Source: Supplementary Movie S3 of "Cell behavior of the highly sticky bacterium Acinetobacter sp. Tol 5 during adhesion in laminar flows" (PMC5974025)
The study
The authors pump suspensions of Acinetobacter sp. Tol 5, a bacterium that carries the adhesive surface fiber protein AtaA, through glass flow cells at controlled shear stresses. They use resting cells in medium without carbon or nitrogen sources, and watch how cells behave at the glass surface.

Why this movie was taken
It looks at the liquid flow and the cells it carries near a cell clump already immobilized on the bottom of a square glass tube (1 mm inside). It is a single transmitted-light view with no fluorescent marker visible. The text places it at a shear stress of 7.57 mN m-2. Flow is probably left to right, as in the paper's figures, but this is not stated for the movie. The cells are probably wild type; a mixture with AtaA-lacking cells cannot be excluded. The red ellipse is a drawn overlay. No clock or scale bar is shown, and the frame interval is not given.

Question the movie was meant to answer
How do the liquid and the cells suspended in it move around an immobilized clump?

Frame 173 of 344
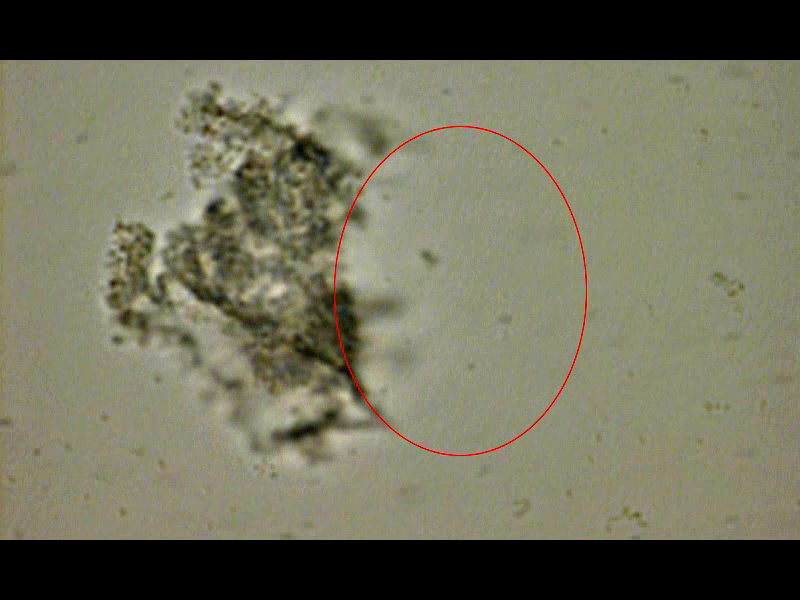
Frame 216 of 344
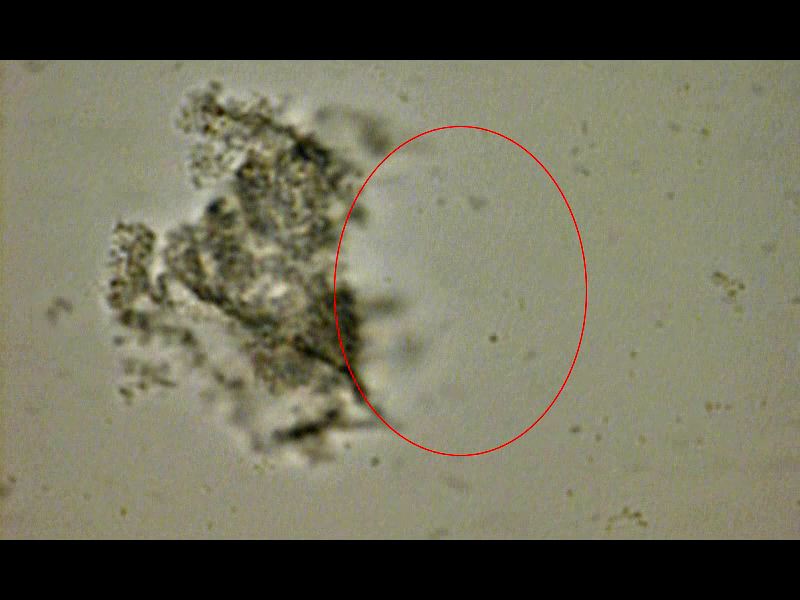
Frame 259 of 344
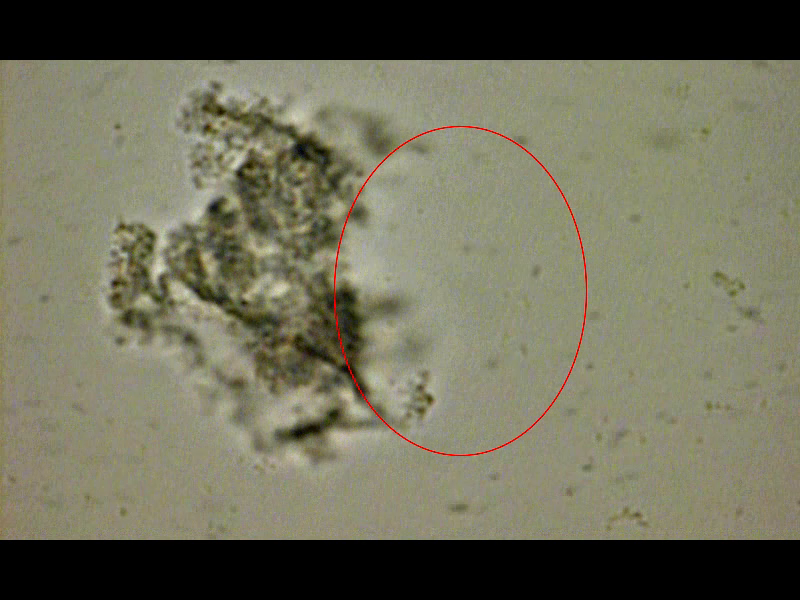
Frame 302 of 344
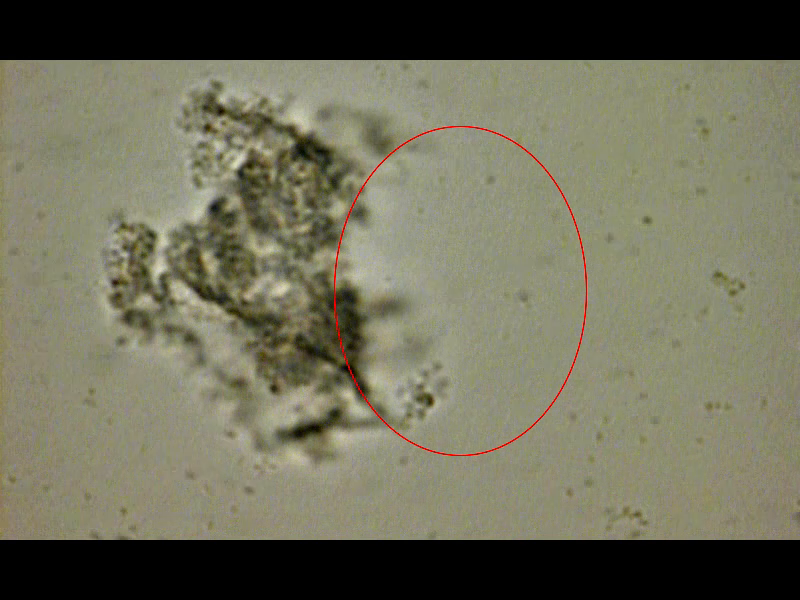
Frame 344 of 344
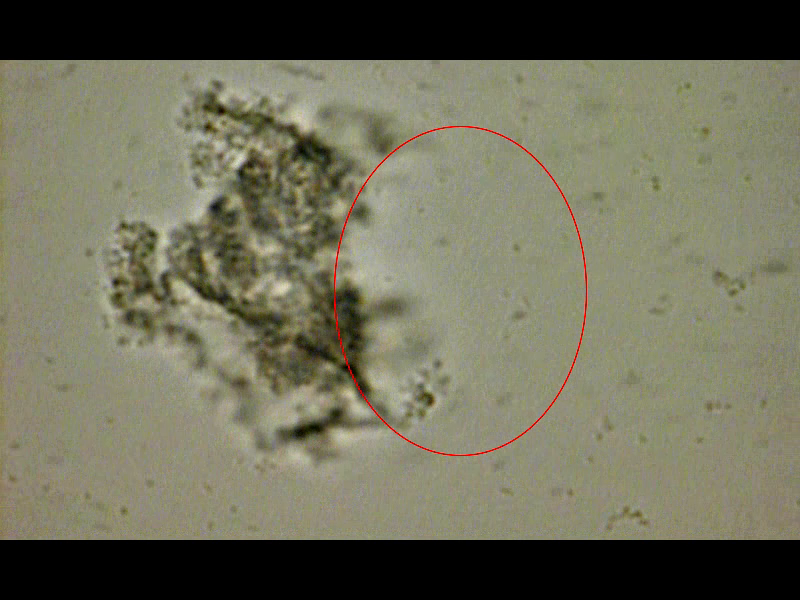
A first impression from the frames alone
Preformed aggregates slide along the exposed flank and are caught only at the rear corner, twice at the same spot. Seen: a loose group of perhaps a dozen or more cells enters upstream at about 212, tumbles along the lower flank at nearly free-cell pace, swings round the trailing strand at the tip (226) and is fixed by about 231. A second group enters at about 268, takes the same route and merges with it by 280. The joined group then holds to 344. Inference: contact alone is not enough for AtaA bonding on the exposed flank. Slower relative motion, or a trailing strand that hooks the group, sets where the colony gains cells. The first catch may prime the second, so the corner would become a self-reinforcing growth site. Two events cannot separate these causes.

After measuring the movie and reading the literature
Drifting bacterial clumps stick behind a fixed clump
Two small clumps of sticky bacteria drifted past the side of one fixed clump and lodged at the same rear corner, but others lodged elsewhere too, and stacking at the rear is what the authors already describe.

The tests that would decide the cause (AtaA-lacking or inert aggregates, reversed flow, captures per contact on each face) cannot be run on these movies, and flank contact cannot be established from one projected view. What follows is about events at one clump.

A clump of the sticky bacterium Acinetobacter Tol 5 sits on the floor of a glass tube while cells and aggregates stream past. Two of two described aggregates did run along its lower side and lodge at the same downstream corner. The first enters at 212, keeps 23-36 px/frame along the flank and is still from 231. The second enters near 268, meets the first at 279-280, and by 282 extra cells sit on its downstream side. They stay to the end, though how much of the second group was kept is not measured. Splices and stage drift do not explain this.

The word 'only' fails. Of eight aggregate-sized catches checked by eye, two were at this corner, five elsewhere on the rear and one over the clump body; two small particles stuck at the upstream edge. Four more off-rear steps were not checked, so the rear share could be as low as 7 of 12. Aggregates that passed uncaught were not reliably counted.

Flow measurements fit slow, inward-turning water behind the clump: about 28 px/frame upstream against 3 just behind, with a bias toward slow particles. The groups were no slower on the flank than other objects there, so sliding contact is not shown. Evidence for a true vortex is thin but not absent: one free cell went back about 14 px, while other reversals are within linking error. Re in the square tube is about 1.2 by my arithmetic on the stated flow rate, below the onset the authors cite.

In Movie S1, two of three aggregates followed lodged at a rear tip after sliding along one side. S2 and S4 cannot resolve single catches.

The source paper makes rear stacking its central finding, in Movie S1 and Figs 4, 6 and 7. It does not discuss the strand or priming. Priming rests on one second event, with rear catches already under way from frame 36. Flocs caught on pillars and leeward attachment of swimmers are the nearest other work opened. Verdict: real events, an instance of what the paper reports, with little added.

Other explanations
1. The strand hooks groups at this corner: about 40% that it contributes. For: 2 of 2 corner groups passed its tip and group 1 swings about it. Against as the general cause: 5 other rear catches. Untested.
2. The first catch primes the second: about 10%. For: group 2 lodged on group 1. Against: 1 event only, the strand lay on its route, and rear catches were under way from frame 36.
3. The authors' twin vortex is needed: about 25%. For: 1 free cell went back about 14 px (frames 37-46). Against: only 2 of 31 long tracks returned more than 4 px, and one of them lies in the caught group. Backward steps near the wake (7% of 111) are no more frequent than in the lower lane, where none are expected (11% of 27), so they are within linking error. A weak or out-of-plane vortex is not excluded.
4. Sliding contact on the flank without bonding (first reader): cannot tell; contact was not shown.
5. Drift or focus artefact: rejected for the two corner catches; clump creep of 4-10 px explains gradual flank change.

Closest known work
Nearest: PMC5974025 (the source, opened): same organism, shear stress and rear stacking of preformed clumps. Left over: the frame-by-frame account of two corner catches at one clump, and the fact that catches also occur elsewhere.
PMC10875045 (opened, passages): rolling Tol 5 clumps seem to incorporate adhered clumps in the same kind of tube; no rear site.
PMC4538384 (opened, passages): preformed P. fluorescens flocs attach to micropillars in creeping flow; a histogram of attachment angle exists but I did not see its values.
PMC7275075 (opened, passages): motile cells attach leeward on pillars, nonmotile cells windward as passive particles do; differs because these are aggregates, and it cautions against assuming rear capture for passive particles.
PMC6637047 and PMC8388712: search abstracts only, not opened.

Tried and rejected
Pixel-change counts on flank and upstream lobe: rejected because the clump creeps. First particle tracker failed with too few tracks and an error; replaced in a check, whose lower-lane sample is only 27 steps with 11% apparent reversals. Automated aggregate census: clump mask ran into the wake and output was cut off, so it is not used as a capture rate. Searches 28, 29, 34 and 35 found related work but no closer report than the source.

